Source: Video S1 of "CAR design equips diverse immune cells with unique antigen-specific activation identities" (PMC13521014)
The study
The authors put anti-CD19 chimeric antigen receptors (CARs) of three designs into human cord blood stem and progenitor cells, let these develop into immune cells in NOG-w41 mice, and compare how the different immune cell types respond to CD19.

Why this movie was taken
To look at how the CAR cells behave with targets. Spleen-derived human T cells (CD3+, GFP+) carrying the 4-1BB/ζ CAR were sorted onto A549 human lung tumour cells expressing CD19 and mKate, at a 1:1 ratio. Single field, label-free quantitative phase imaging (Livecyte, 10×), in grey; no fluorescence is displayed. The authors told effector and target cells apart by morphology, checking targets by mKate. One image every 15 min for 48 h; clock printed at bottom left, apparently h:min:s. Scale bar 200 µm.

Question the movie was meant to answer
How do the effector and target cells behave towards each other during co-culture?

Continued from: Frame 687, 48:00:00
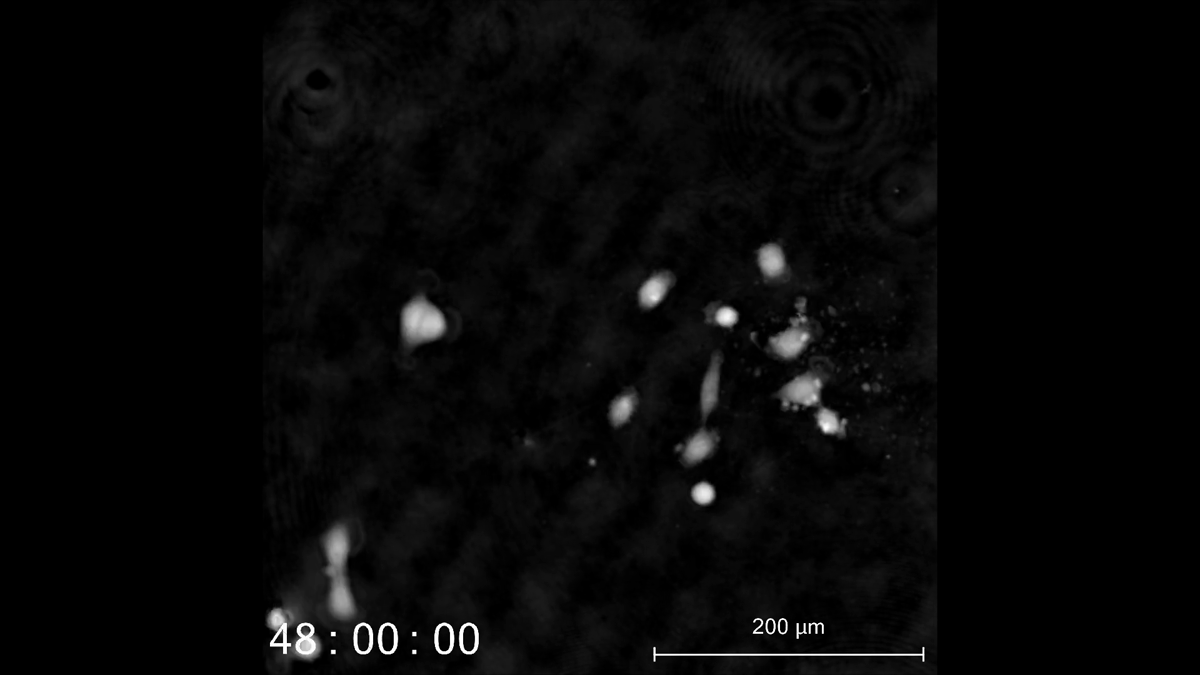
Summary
The system pairs CAR T cells, which should recognise CD19 directly and kill through granules, with CD19-bearing A549 tumour cells. At 0 h about seven tumour-like cells lay scattered, with only one or two small bodies. By 6 h around a dozen small bodies, some probably T cells, had gathered, mainly beside the large cell on the right. Some stayed on their targets for hours, riding along as the tumour cells crawled.

The tumour cells kept proliferating. Nine times a rounded or shortened cell became two similar touching bodies: at 1:00, 4:00, 8:45, 11:15, 12:15, 28:45, 31:00, 37:30 and 38:00. After four of these (4:00, 8:45, 28:45, 31:00) the products merged into one outline for hours. Three such pairs later came apart, by 23:15, 42:00 and 46:45; the left pair never visibly did, so it may be one binucleate cell. Most tumour cells also alternated between spreading and rounding, so rounding proved a poor sign of injury. By 48 h about 14 tumour-like bodies were present, roughly double the start. The four cells that began on the right underwent six of the divisions, and all ten expected descendants remained, so none there had been lost.

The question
The movie answers partly. Probable T cells gather at some tumour cells and hold them loosely, but contacts shift, and at least one ended with its target alive (46:15–48:00). The targets show no visible avoidance or death; they crawl, respread and divide, four times with a small cell attached or beside them (8:45, 28:45, 31:00, 37:30). Thus contact occurs without visible killing over 48 h. Death would probably have been recognisable: in both companion videos, taken the same way, some round cells bleb and break into dim fragments.

Three things limit this. Identity rests on morphology, and many clustered bodies, only about 3–8 µm wide, may be fragments. Phase imaging shows neither CAR signalling nor granule release. With one field and no CAR-negative control, the role of CD19 and the extent of killing or growth suppression remain unknown.

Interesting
1. In three divisions (28:45, 31:00, 37:30) the attached small bodies ended mainly on one daughter. Unequal inheritance could leave sisters under different immune pressure. I am moderately sure of the events, unsure of the passengers' identity. Tracking GFP, mKate and calcium or caspase reporters through division would test this.

2. Beside one tumour-cell group, free bodies under 5 µm rose from almost none to about ten between 6 and 12 h, while T-cell-sized ones stayed at about three to five, and no tumour cell broke up. They are probably remnants of dying T cells, though tumour-shed material is possible; CD19 CAR T cells in nanowells often undergo apoptosis after contact (PMC4288473). I am confident of the change, unsure of its cause. GFP, mKate and annexin V imaging at higher magnification would test it.

3. Sibling tumour cells often stayed joined for 12–15 h, and from about 39 h cells repeatedly stretched threads and recoiled, including cells that met by crawling. Poor substrate adhesion, cytokines or T-cell contact could favour this. I am confident of the behaviour but only guessing at the cause. Useful comparisons are A549 alone, CD19-negative A549, CAR-negative T cells, cytokine blockade and a more adhesive coating, with nuclear and midbody labels.

